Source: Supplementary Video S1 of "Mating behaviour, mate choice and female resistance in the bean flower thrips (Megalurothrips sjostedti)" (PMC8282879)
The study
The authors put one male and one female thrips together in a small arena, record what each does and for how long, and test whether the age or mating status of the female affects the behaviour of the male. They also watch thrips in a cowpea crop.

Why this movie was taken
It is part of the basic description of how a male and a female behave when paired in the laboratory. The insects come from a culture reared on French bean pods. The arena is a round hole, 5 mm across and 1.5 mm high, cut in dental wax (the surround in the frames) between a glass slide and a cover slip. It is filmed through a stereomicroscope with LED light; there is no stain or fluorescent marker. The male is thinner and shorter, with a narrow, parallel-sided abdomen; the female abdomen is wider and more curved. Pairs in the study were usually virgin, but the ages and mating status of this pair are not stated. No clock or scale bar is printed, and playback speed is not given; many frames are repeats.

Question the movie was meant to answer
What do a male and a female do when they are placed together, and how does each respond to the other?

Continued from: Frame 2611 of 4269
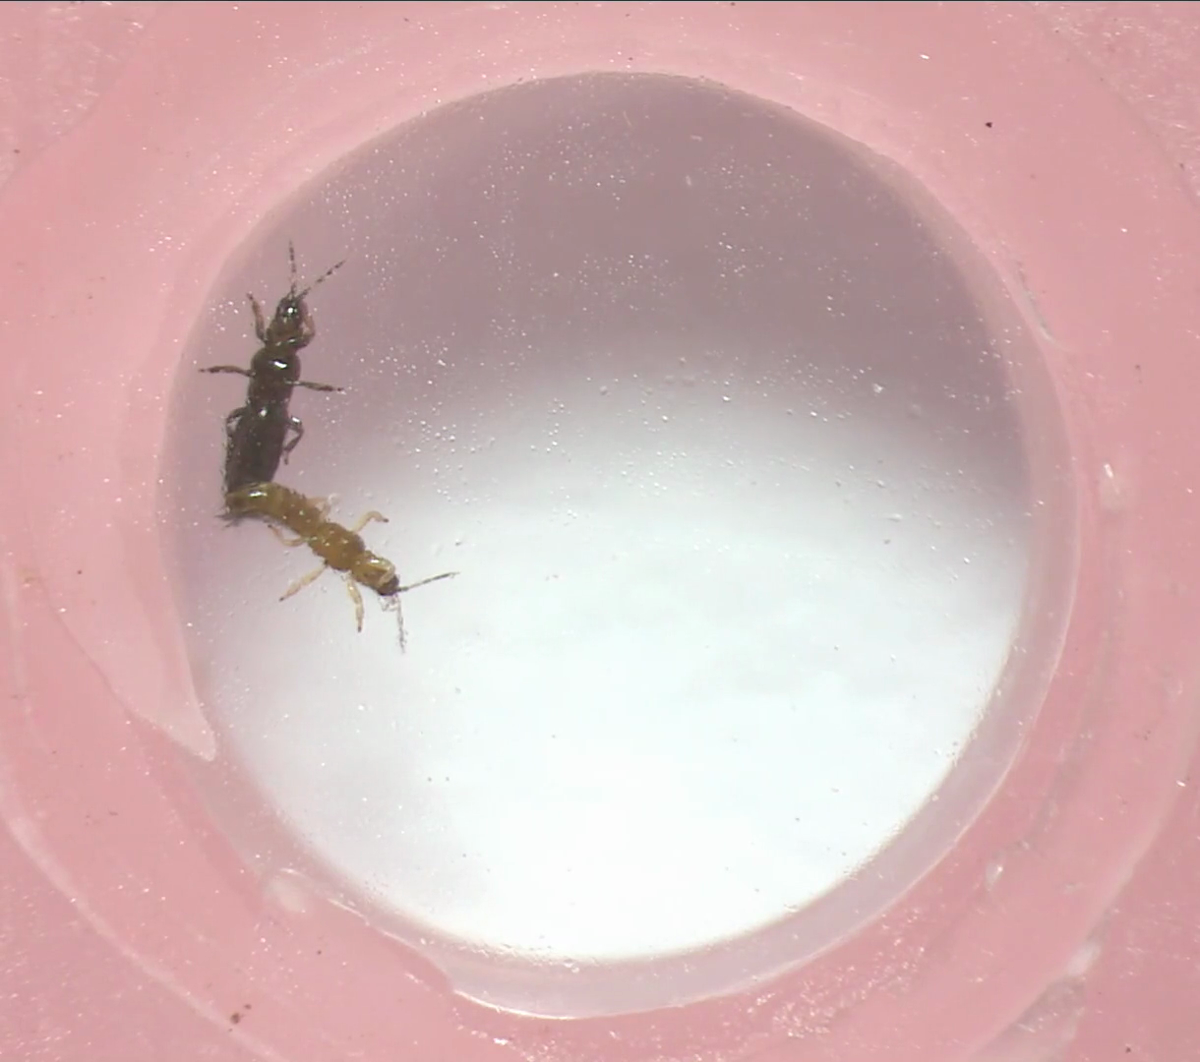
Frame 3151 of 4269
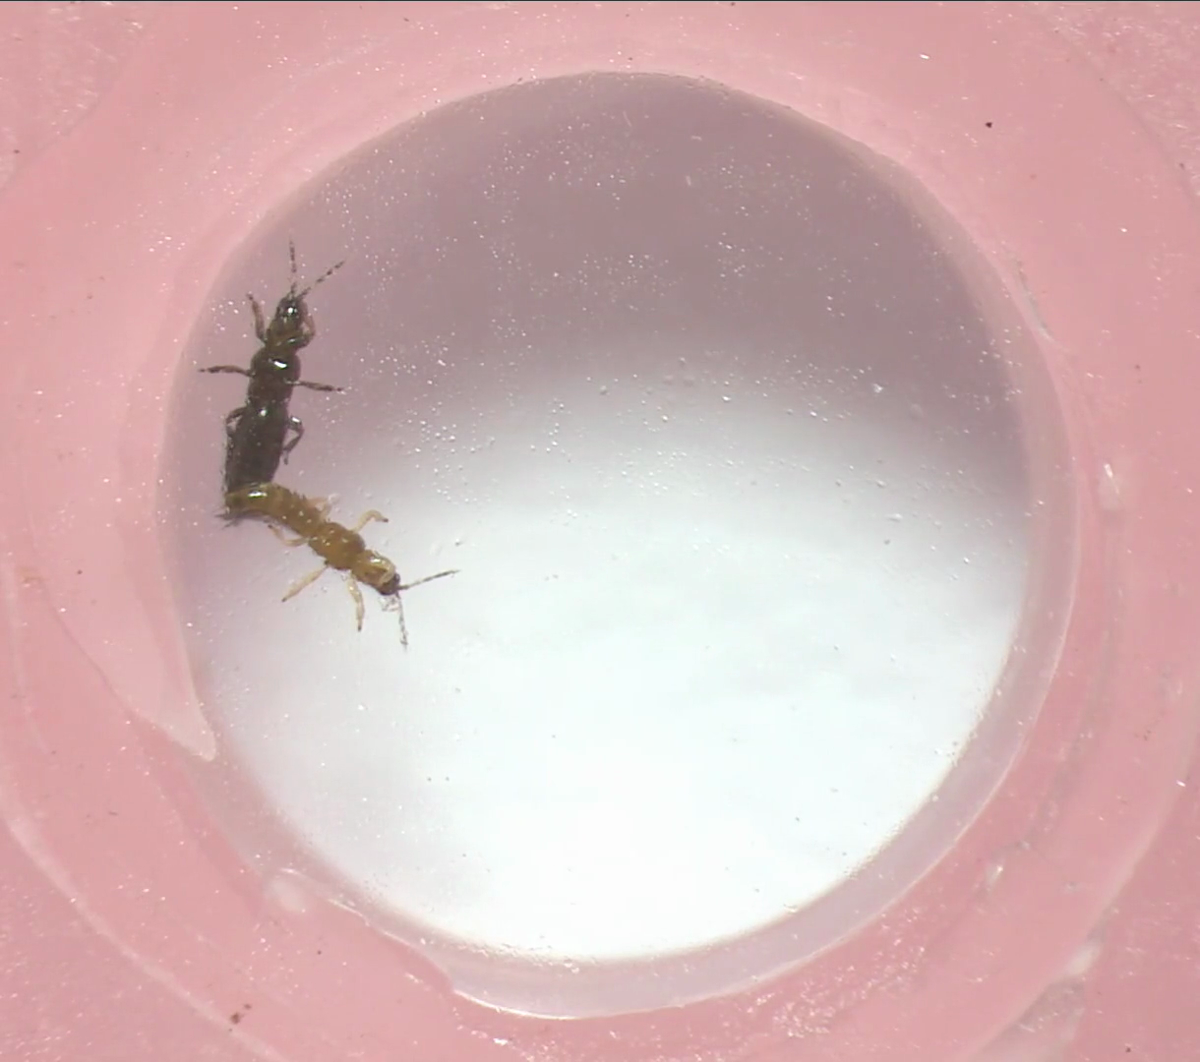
The pair stays in quiet copulation, with no visible change in the coupling. The female's feet, antennae and abdomen hold the same pose, and the male's abdominal tip remains against her tail end while he faces away. Any displacement of his antennae or legs is too small to count as a movement.

This further weakens the idea that the earlier adjustment at the joint began uncoupling. Neither insect is visibly pulling, so the genital lock probably needs little body movement to hold, and slow sperm transfer could continue inside. Stillness alone cannot distinguish active transfer from males simply remaining attached after it, which in other insects can delay a female's remating. No pumping is visible, and because many frames are repeats, this rest cannot be timed.

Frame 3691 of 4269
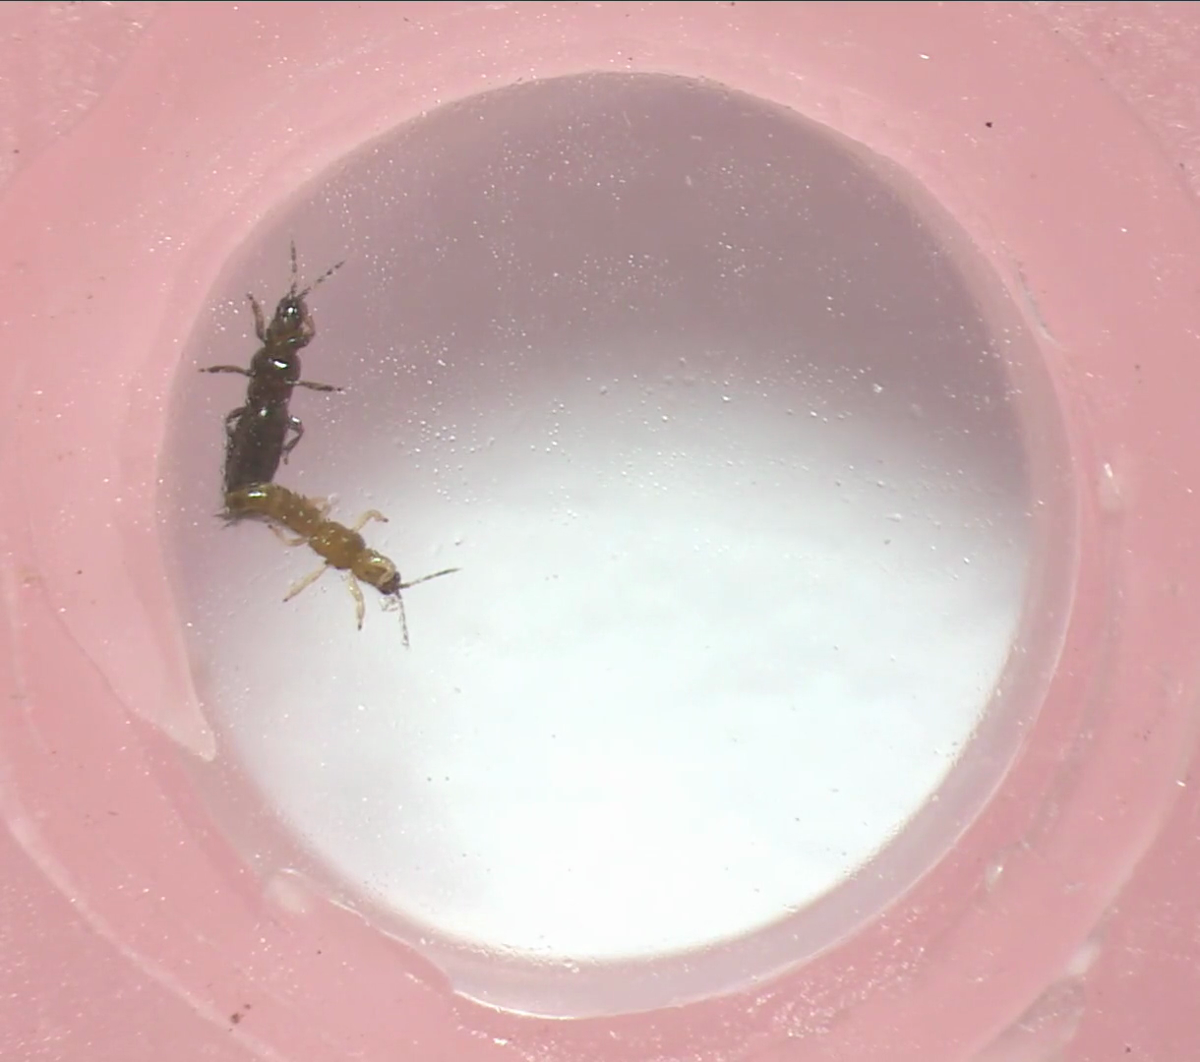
The pair remains in quiet copulation, with no visible change in the coupling. The female keeps her feet, antennae and abdomen in the same pose without towing or flicking. The male's abdominal tip stays against her tail end while he faces away with his legs splayed. His head and near legs may have shifted by about 0.01 mm, too little to count as a movement.

All the towing seen so far came earlier in the mating, and only small postural shifts have followed, so the female has probably settled rather than kept testing the link. That pattern favours tolerance over a continuing attempt to shed him, though fatigue or inability to break the lock would look similar. Neither partner shows preparation to part. Sperm transfer is still unseen, and repeated frames prevent timing this rest.

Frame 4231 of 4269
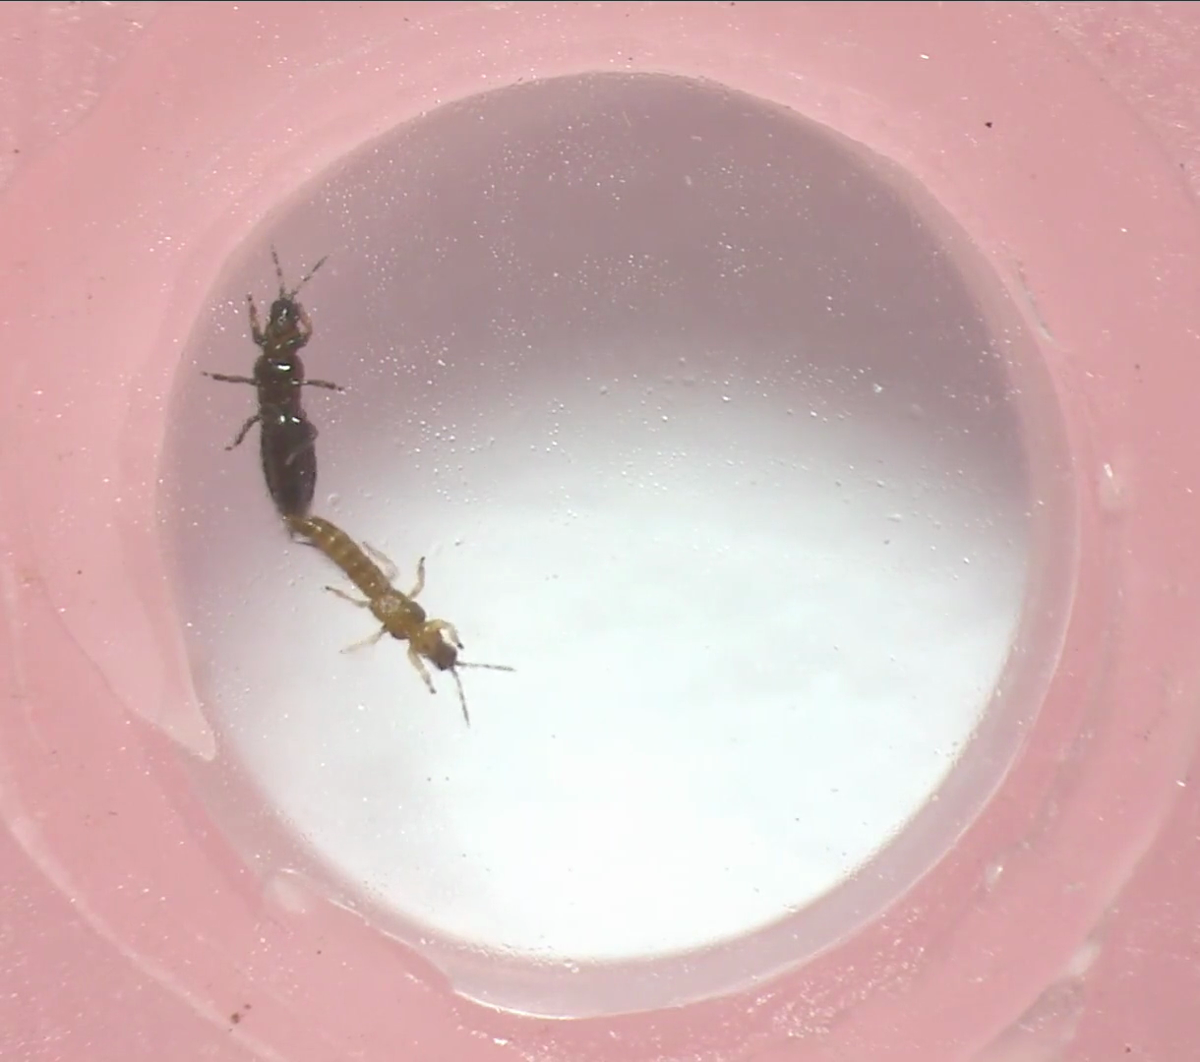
The long quiet copulation gives way to a strong pull at the genital joint, probably the start of separation. Both insects hold their pose for most of the interval. Then, late, the male's antennae shift first, and over several successive views his legs change place and he walks head-first away from the female by about 0.5 mm. Her abdominal end swings about 0.35 mm off the wall toward him.

Her head and front and middle legs stay almost in place, so this reverses the earlier towing: the male is probably doing the pulling. His abdomen has straightened and looks longer, as telescoping segments under tension would. Her pointed tip no longer projects past him; the bodies now meet end to end, suggesting that his hook around her has loosened. In western flower thrips mating usually ends in this way, with the male walking off and pulling the abdomen tips apart (PMC6797189).

She may be helping, since one hind leg now braces outward and the other seems raised against her abdomen, perhaps pushing at him or grooming. The tips still appear to touch, but whether the genitalia remain locked, or sperm transfer is complete, cannot be seen.

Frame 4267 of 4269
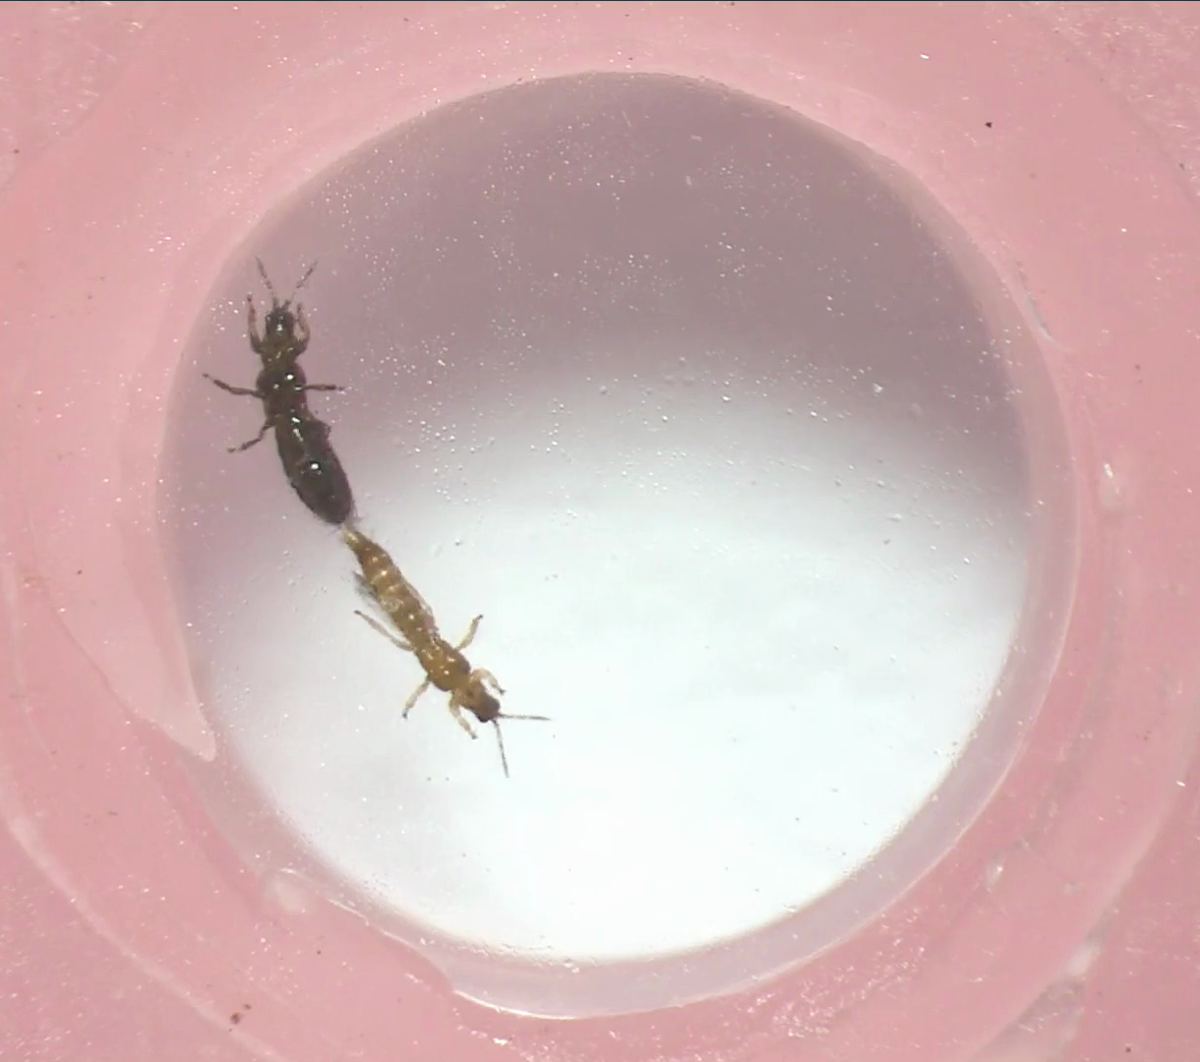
The male keeps pulling head-first against the coupling with clear stepping, while the female acts as the anchor. His head advances steadily by about 0.3 mm, and his legs change places from view to view. Her feet stay planted and her head hardly moves, but her abdominal tip is drawn about 0.3 mm farther from the wall. The two bodies come nearly into line, as expected under tension. This supports male-led separation; her hind leg shows no clear push.

His wing fringes now show along both edges of his abdomen, while its segments stay in full view and his legs still arise from the face turned toward us. He therefore probably has not rolled over: his wings lie on the far side and have become visible as the abdomen straightens and slides clear. With his underside toward the glass, his feet have the purchase to pull.

At the end only a narrow, pale bridge joins the tips. It is probably his stretched terminal segments or partly withdrawn genitalia, so the lock seems to be giving way.

Release itself is not seen, so the pair probably remains attached by a last link. Coupling is well supported, but sperm transfer and mating duration remain undetermined.

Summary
A male and a female thrips, probably using touch and cuticular chemicals at close range, go from chance proximity to genital coupling and then to the start of separation. Playback speed is unknown, so times are frame numbers. They begin apart (frame 1), lie close at the wall by frame 10, and then walk the rim mostly on opposite sides. He first mounts at about frame 257; she carries him half a circuit and they part by about frame 337. They meet head to head again at about frame 417, he mounts by about frame 449, and she carries him over most of a circuit until his abdomen is hooked to hers (frame 550). By about frame 609 he faces away, joined only at the tail, and his middle legs sweep for a while, probably displaced stroking. The female walks in short bouts up to about frame 1306, with one last advance before frame 1846, drawing him tail-first. The link withstands pull and rotation, which suggests that his genitalia anchor in her tract. The pair then rests, with one small adjustment around frames 2062–2071. From about frame 4193 the male walks off head-first, and at frame 4267 only a narrow, pale bridge joins them. Sperm transfer and release are not seen. In haplodiploid thrips, sperm would allow her to produce daughters.

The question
The movie answers this for one pair. Twice the female turns away from a near head-on meeting and the male follows, mounts and curls his abdomen to hers. The first mount fails and the second holds (frame 550). He then turns to face away while coupled (by frame 883). The female walks with him attached (frames 919–1306) and then stands still (frames 1846–3691), without visible abdominal flicking during the coupling, which fits tolerance better than continued rejection. He appears to lead the separation while she stays planted (frames 4231–4267), as western flower thrips males usually do (PMC6797189). Why the first mount failed remains open: she bent her abdomen strongly, which could help or refuse him. The recording is probably cut just after frame 1. Sexes are inferred from body form. One pair of unstated age and mating status cannot show how typical these responses are, or test female age and mating history.

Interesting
1. The male turns from her back to an end-to-end posture (frames 550–610), yet later both insects seem to show us their undersides, so he stands the same way up as she does (frames 928–4267). His abdomen then probably twists near the joint. The turn is clear; the twist is a guess. Flash-freezing pairs at each stage for micro-CT would show it.

2. The joint survives towing at changing angles with little leg grip on her, yet gives way gradually when he pulls (frames 919–1306, 4231–4267). He may release an active lock, or force may overcome it. I am confident about the towing, not the mechanism. Electron microscopy of coupled genitalia and force measurements at early and late stages could separate these.

3. His middle legs go on sweeping after he has turned away, then stop, and a long stillness follows that he ends. In western flower thrips the females become calm once males stroke them (PMC6797189), but here the legs cannot reach her back. Stillness could serve sperm transfer or, afterwards, mate guarding. The sequence is clear in this pair; its function is a guess. Removing a middle leg would test the stroking. Interrupting pairs at set times, then counting stored sperm, daughters and female remating, would test the stillness.

